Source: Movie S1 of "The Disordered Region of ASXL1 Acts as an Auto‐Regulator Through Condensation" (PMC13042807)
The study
ASXL1 is a chromatin scaffold protein often mutated in blood cancers. The mutations usually cut off its C-terminal part, within a very long intrinsically disordered region. The authors express full-length, truncated and altered versions in human cell lines and ask how this region affects where the protein is and how it behaves.

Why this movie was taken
It is part of the basic description of a common patient truncation, ASXL1-TR (R646fsX12), in living cells. Human 293T cells express ASXL1-TR tagged at its C-terminal end with mEGFP, so green shows where the truncated protein is and brighter green means more of it. There is a single panel with only the green channel; no DNA or membrane marker is shown. Time-lapse confocal imaging (Zeiss LSM880), one image every 49 s; the file has 26 frames, so about 20 min if each frame is one time point. No clock or scale bar is visible in the first and last frames.

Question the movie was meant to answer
How is the truncated protein distributed in a living cell, and does that distribution change over minutes, and in what way?

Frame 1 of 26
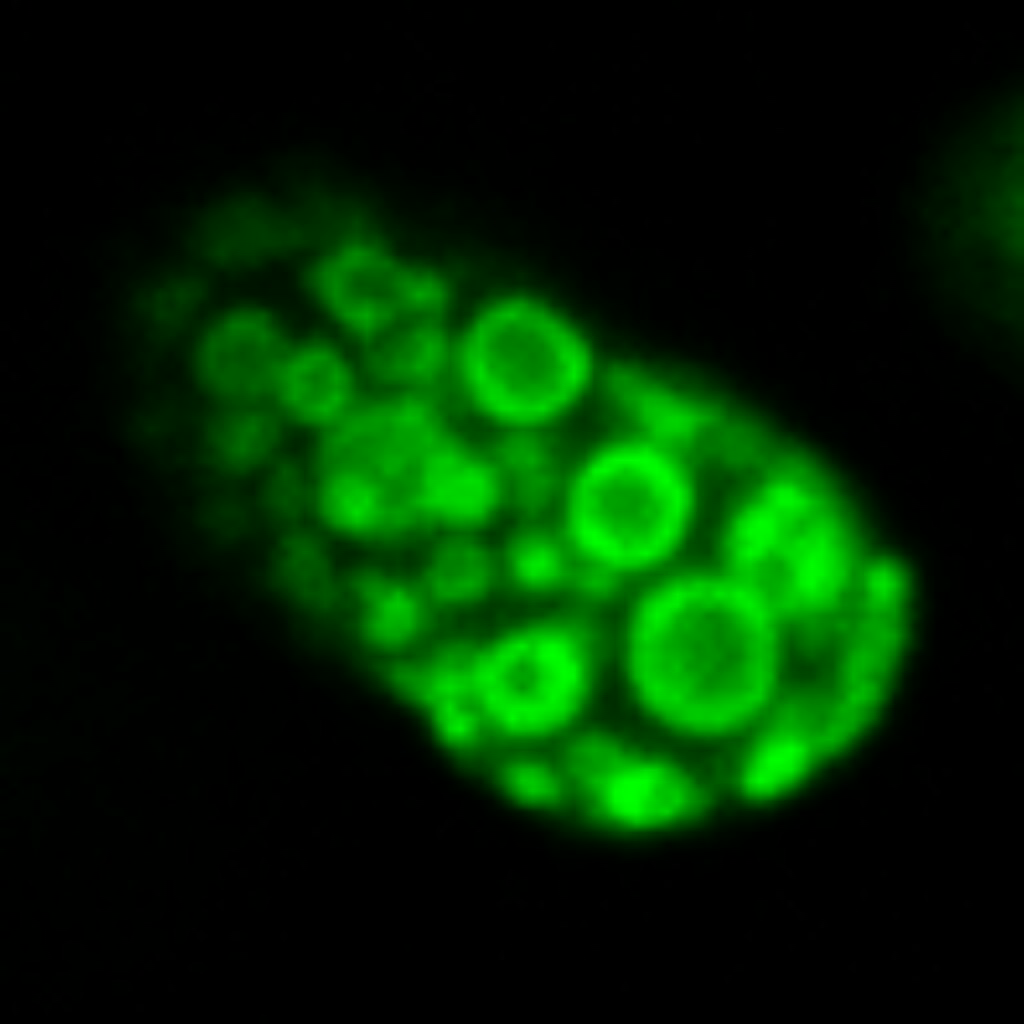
ASXL1 is a nuclear scaffold that brings chromatin enzymes together. In other work its N-terminal half binds BAP1, which removes ubiquitin from histone H2A, while the far C-terminus carries a PHD finger. R646fsX12 keeps the BAP1-binding part but loses the PHD finger and most of the long disordered region, whose weak, multivalent contacts could tune how the protein self-associates or dissolves. The movie asks whether ASXL1-TR-mEGFP forms fixed structures or bodies that move, fuse and remodel over minutes.

At the start, ASXL1-TR is already strongly partitioned into many bodies packed into one smooth oval compartment, probably a nucleus, though without a DNA marker this is inferred. Several large bodies are round shells with a dimmer core, while others are small and solid or irregular and lobed, some pressed along the compartment edge. The cores are still brighter than the gaps between bodies, so they probably contain some ASXL1-TR, although light from the shell above and below may add to this. The round outlines suggest surface tension, as in liquid-like condensates, but one frame cannot show fluidity; the protein could instead coat another structure. Touching bodies may be fusing or simply stuck together. High expression in this cell may also promote assembly.

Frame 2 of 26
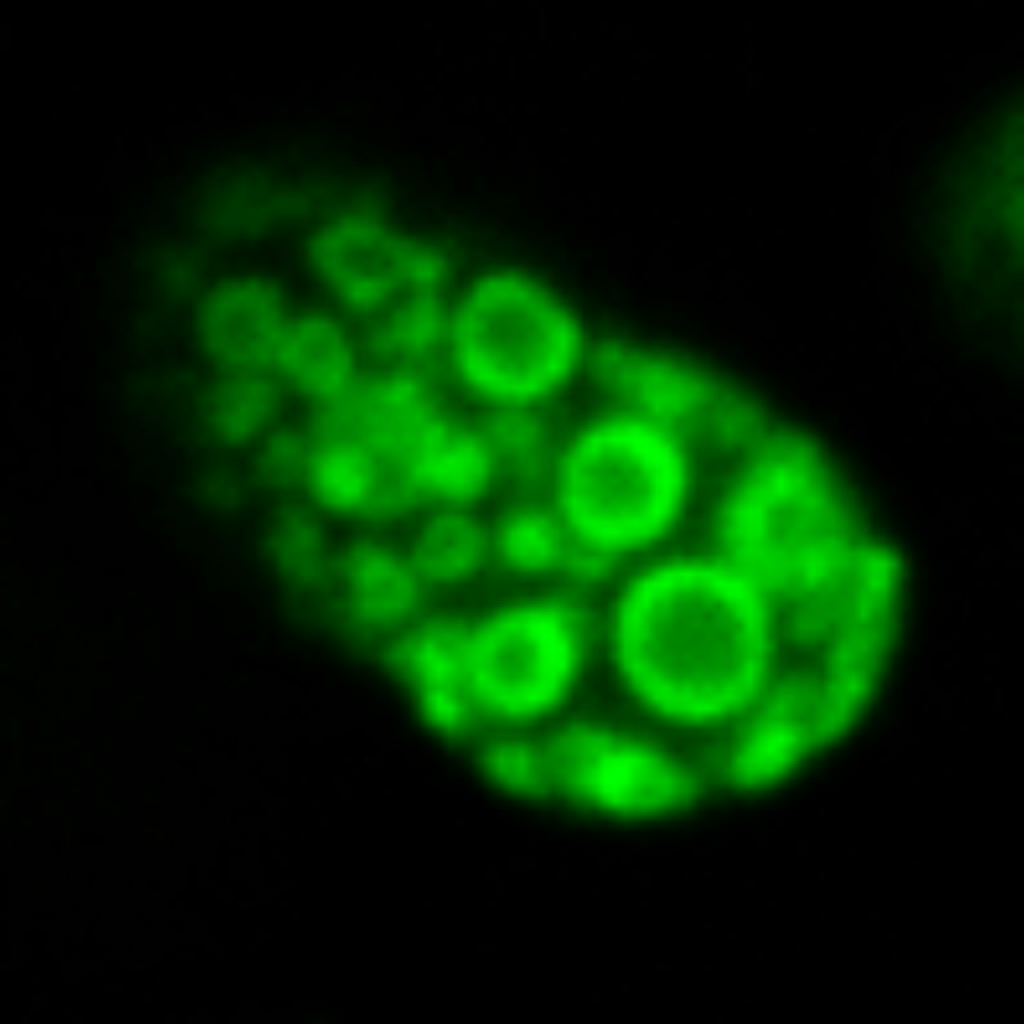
Over these roughly 49 s the ASXL1-TR bodies mostly keep their identity. The whole compartment shifts slightly, and nearly all bodies move with it while keeping the same neighbours, so this is movement of the nucleus, cell or stage rather than bodies travelling individually. The large round shells keep their size and dim cores, so the hollow form is stable at this timescale. Bodies that do not mix freely may be held in place by surrounding chromatin or simply by crowding, though neither is visible here.

The irregular bodies change more. The lobed one near the broad end of the compartment now looks like a more continuous ring around a dim centre, and its link to neighbouring edge material looks fuller. This could be early coalescence, but a small focus shift could look the same. Two touching round bodies at the dimmer end remain distinct, so contact alone does not bring rapid fusion; a viscous material or a resistant surface could explain that.

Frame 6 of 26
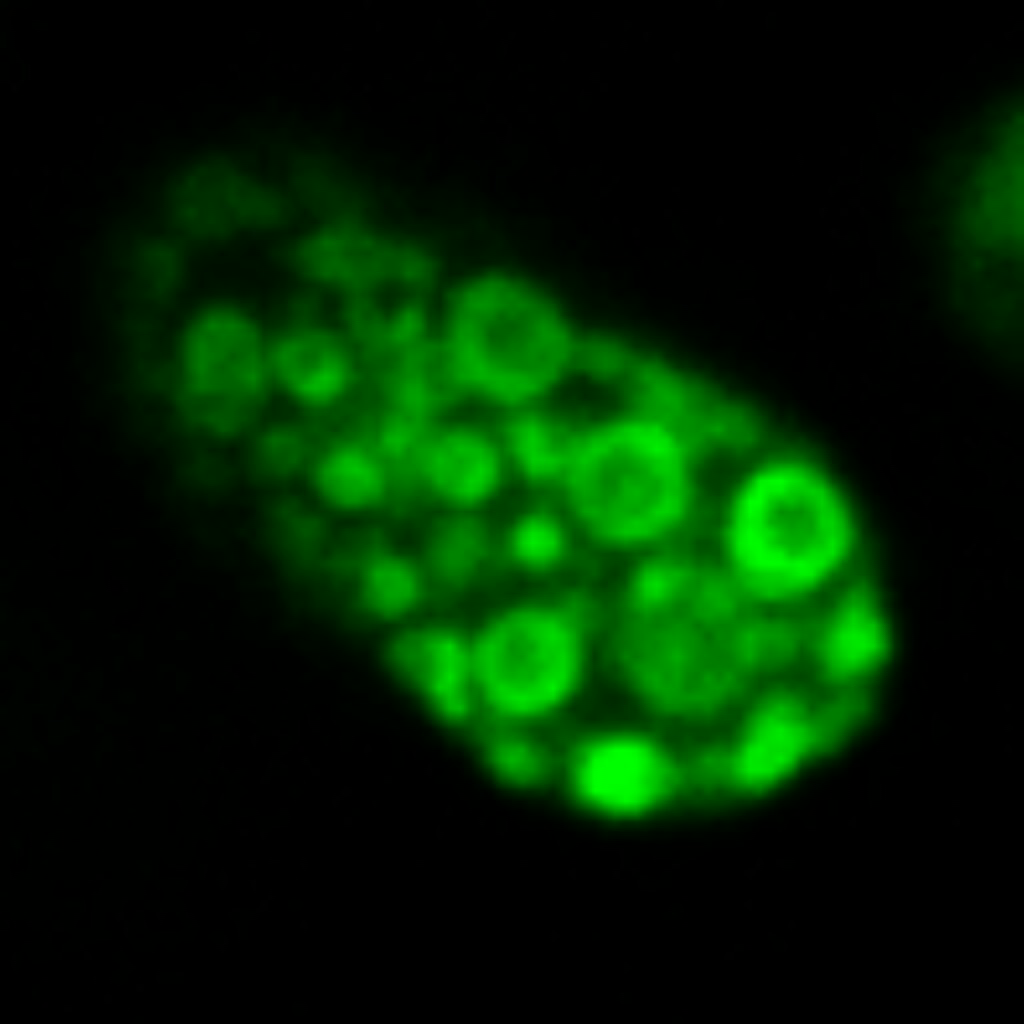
Over about 3 minutes, the ASXL1-TR bodies remodel individually while staying close to their original neighbours. The lobed body at the broad end loses its link to the edge material and tightens into a smooth, nearly circular shell, its core partly filling and reopening on the way. An elongated edge body likewise becomes compact and bright. This rounding fits surface tension in a slowly flowing condensate and strengthens the liquid-like reading.

The largest shell goes the other way, losing its bright rim within one interval at unchanged width and then fading to a mottled, blurred disc. ASXL1-TR may be leaving its surface, but the body may also have moved out of focus. Nearby shells stay hollow, yet their rims also lose roughly a third to two thirds of their contrast with the core, so tilt or drift probably contributes. The lobed body gains contrast meanwhile, so its rounding is not explained that way.

At the dim end, the touching pair separates, so that contact was not lasting adhesion. One partner now forms an elongated body with the neighbour below it, a likely fusion not yet relaxed to a sphere, though overlap in depth remains possible.

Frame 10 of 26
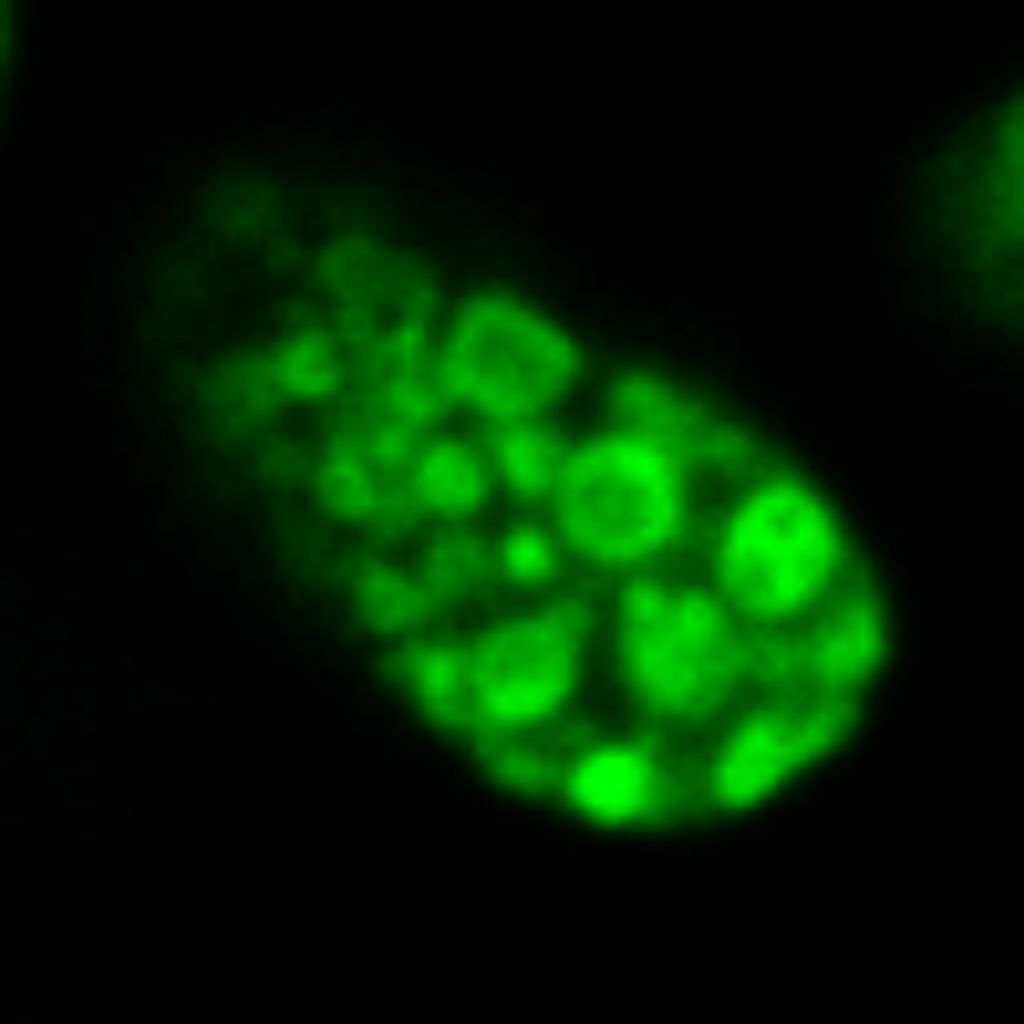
ASXL1-TR bodies now switch internal organisation quickly and unevenly. The brightest shell, at the edge of the broad end, loses its central hollow within one 49 s interval. ASXL1-TR then appears to fill most of it, leaving small off-centre pockets that shift over the next minutes. Its section shrinks by about 15% in that step, then holds steady while the pockets keep moving, so protein or the excluded material has probably rearranged inside. The first filling is less certain: in the same interval the dim half of the compartment loses about 15% of its area and a shell on its flank nearly loses its hollow, which suggests tilt or a focus shift, and a slice through the shell's cap could look similar.

The largest faded disc stays diffuse for about 2.5 minutes, then is abruptly replaced by a smaller, brighter lobed body continuous with two small bodies on its border. This suggests contraction and fusion, or new material entering the plane.

Rounding is not one-way, so my simple surface-tension reading was incomplete: two shells become angular or tapered, and an edge body stretches along the periphery. Chromatin, adhesion or active forces may deform them. At the dim end, the suspected fusion does shorten, from clearly elongated to a nearly round, hollow single body within about 2.5 minutes of the two joining, as a viscous merger should. It then blurs and fades, probably leaving the plane.

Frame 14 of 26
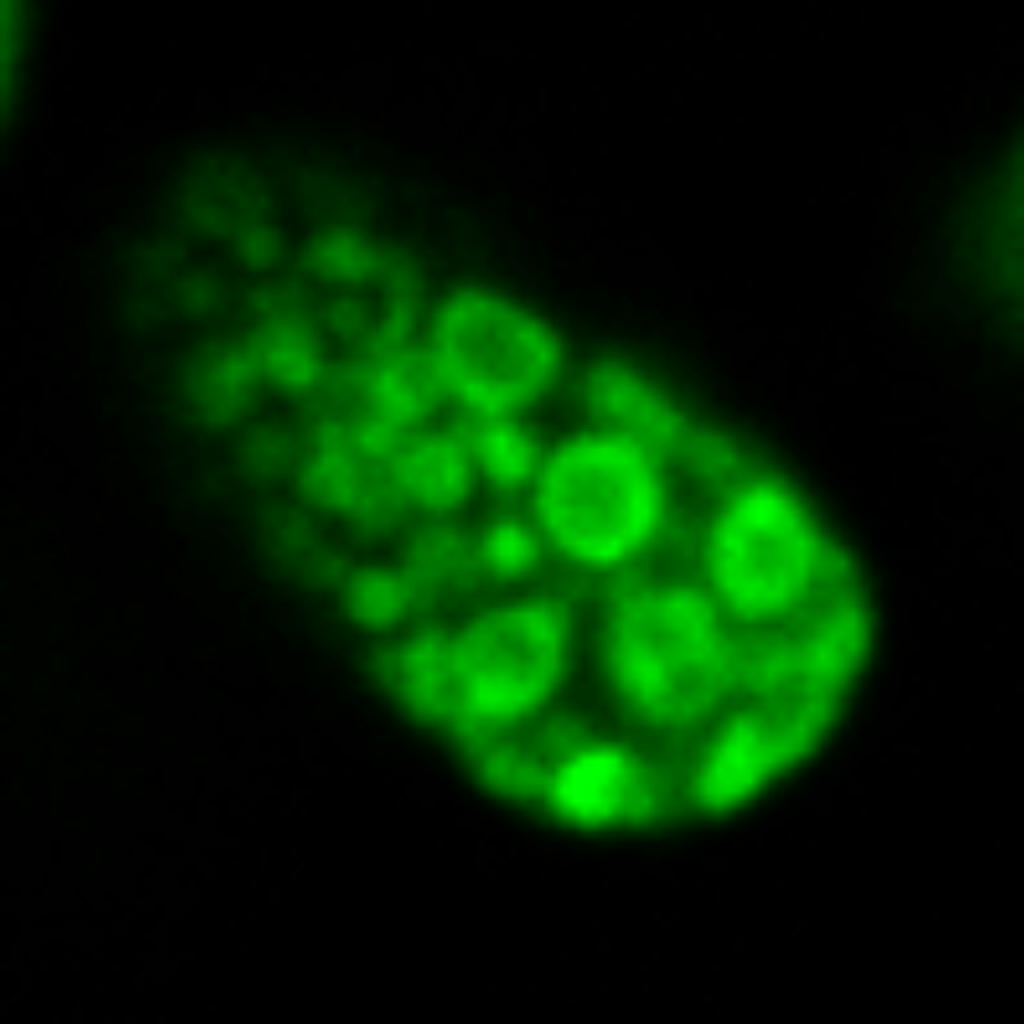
ASXL1-TR bodies now tend to recover the hollow form, so the shell looks like a state they return to. In the bright body at the edge of the broad end, the scattered pockets give way within about 100 s to one larger off-centre core, leaving ASXL1-TR as a thick cap at one pole; by now it forms a complete rim again. Pockets that coalesce suggest a fluid interior, with ASXL1-TR demixing from some excluded material, perhaps RNA or other proteins.

The lobed body keeps its two knobs for about 2 minutes, then they blend into it and it becomes a rounder, uneven shell. This strengthens the earlier fusion reading and suggests slow, viscous relaxation. Sharper detail at the dim end and clearer cores in several shells mean a small focus change may contribute.

The tapered and angular shells have not rounded, and the solid edge bodies persist, so deformation is still locally maintained and not every body hollows.

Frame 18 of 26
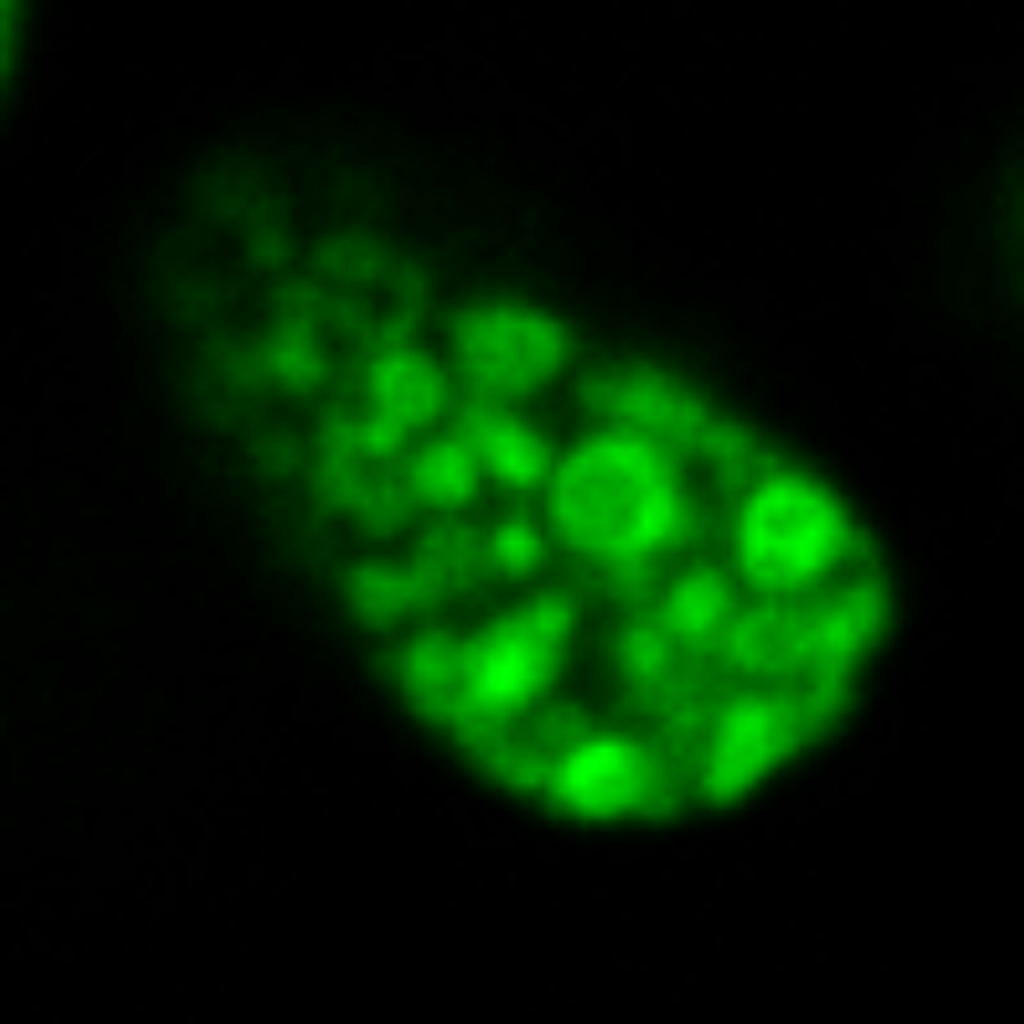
ASXL1-TR bodies now lose hollow structure more than they gain it. The uneven shell formed from the lobed body opens a dark gap within one interval; by the next, its ring has given way to two small separate bodies amid dimmer ASXL1-TR, and these stay apart for the next 100 s. Fragmentation or partial dissolution would explain this, but so would the plane leaving the shell, so the earlier fusion may not have been complete or lasting.

The tapered shell gathers ASXL1-TR on one side and ends as a compact, solid, elongated body. The angular shell loses its core abruptly and narrows by about a quarter in the same interval, so it either contracts or is now cut through its cap. The bright edge body fills in again, then reopens off-centre pockets, so my view of the shell as the state bodies return to was too strong: filled and hollow forms seem to interconvert. Over these 3 minutes this body's section also shrinks by about a fifth, so it is losing material or sliding out of the plane.

The central shell stays round and hollow with its rim thicker on one side, so stability differs between neighbours. Further dimming at the dim end suggests tilt or drift contributes.

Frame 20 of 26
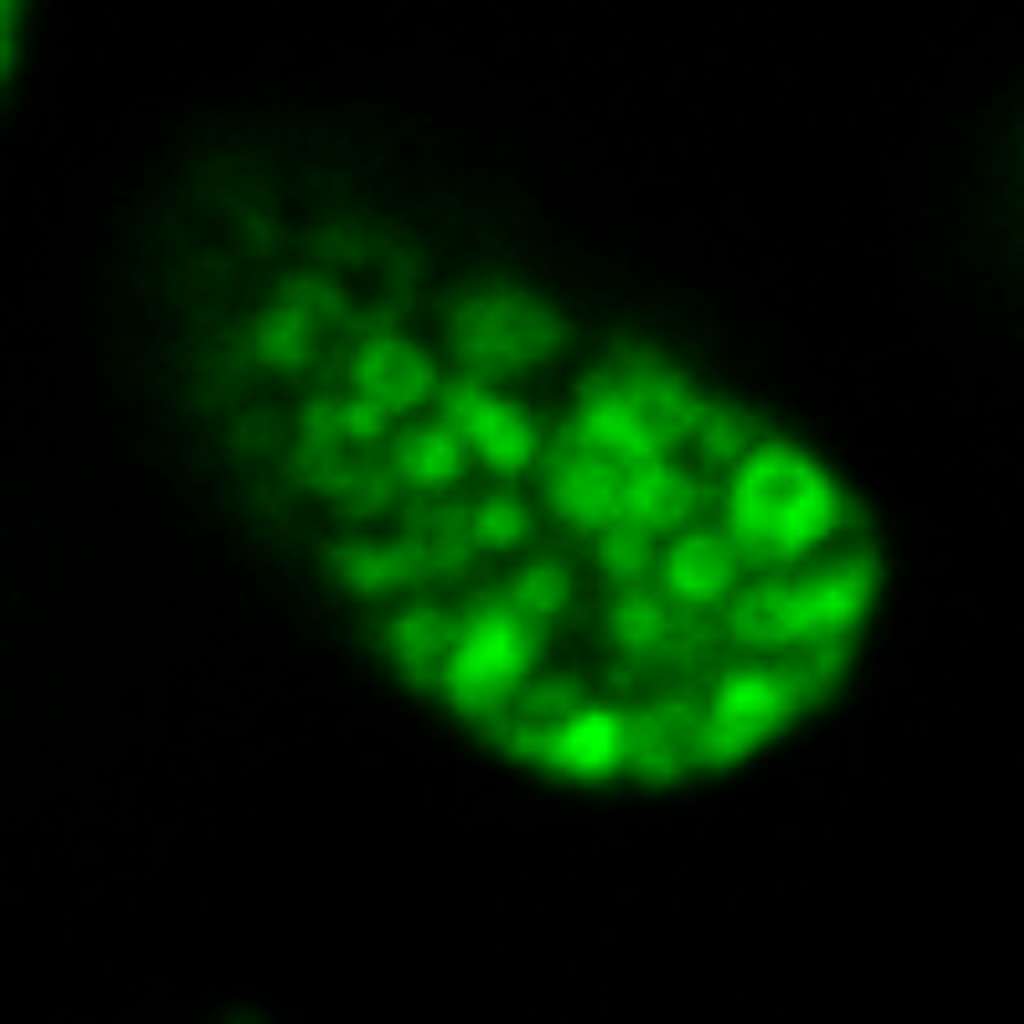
The most stable ASXL1-TR body now gives up its hollow form. The central shell first fills in and loses its sharp rim at almost unchanged width. By the next interval, it is a cluster of unequal lobes that merges with brighter material toward the nearby edge. The largest shell earlier went through a similar sequence of shell, mottled disc and lobes, so this may be a recurring way for shells to rearrange or fuse with neighbours. The whole compartment's section and brightness also fall here to their lowest so far, so a plane sliding through the shell's cap into bodies beyond probably contributes, though a simple cap should first narrow.

The elongated body formed from the tapered shell pinches, leaving a small round piece at its former tip. The neck stays far brighter than the gaps between bodies, so this is at most the start of fission, or two bodies that never fully mixed. In the bright edge body, two pockets divided by an ASXL1-TR bridge give way to one off-centre core, repeating the earlier pocket coalescence and supporting a mobile interior.

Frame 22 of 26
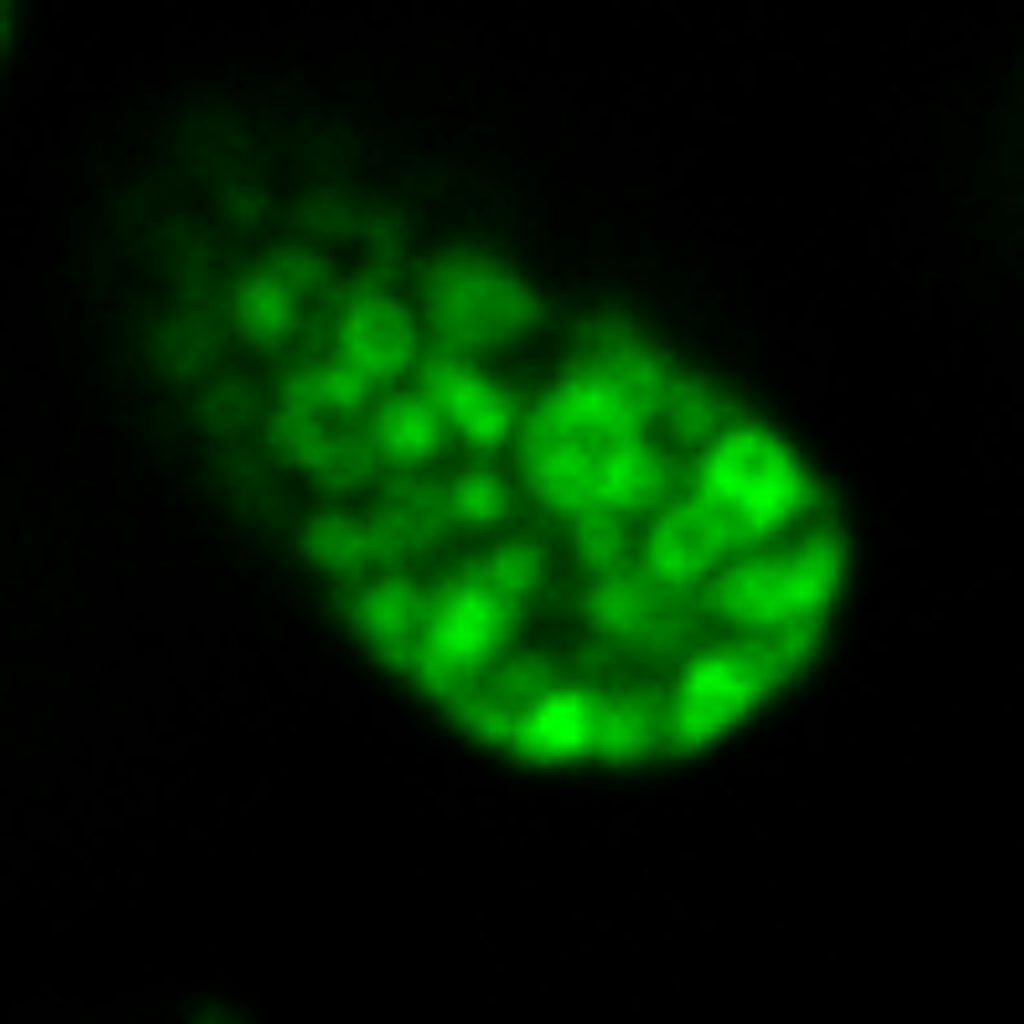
ASXL1-TR bodies now join and round up more than they break apart. The central cluster draws its lobes together: the gaps narrow within one interval, and by the next it is a rounder, mottled body with a small dim centre. The lobed stage therefore looks more like a passing rearrangement of material that stayed together than like breakdown. Surface tension could restore the outline, but the compartment's section and brightness recover over the same 100 s, so the plane may simply be returning through the shell. The pinched body also keeps a continuous neck to its tip, so it has not split.

The solid round body beside the bright edge body, the larger of the two left by the uneven shell, gains a dim core and moves closer while a bridge of ASXL1-TR grows between the two and thickens over about 100 s. The edge body's own pocket shrinks, and its outline extends toward the bridge. A widening neck is what early fusion of viscous droplets should produce, although the cores remain separate, so mixing is incomplete. Hollowing during contact suggests that excluded material can redistribute inside the body.

The small focus change would not readily explain a growing neck.

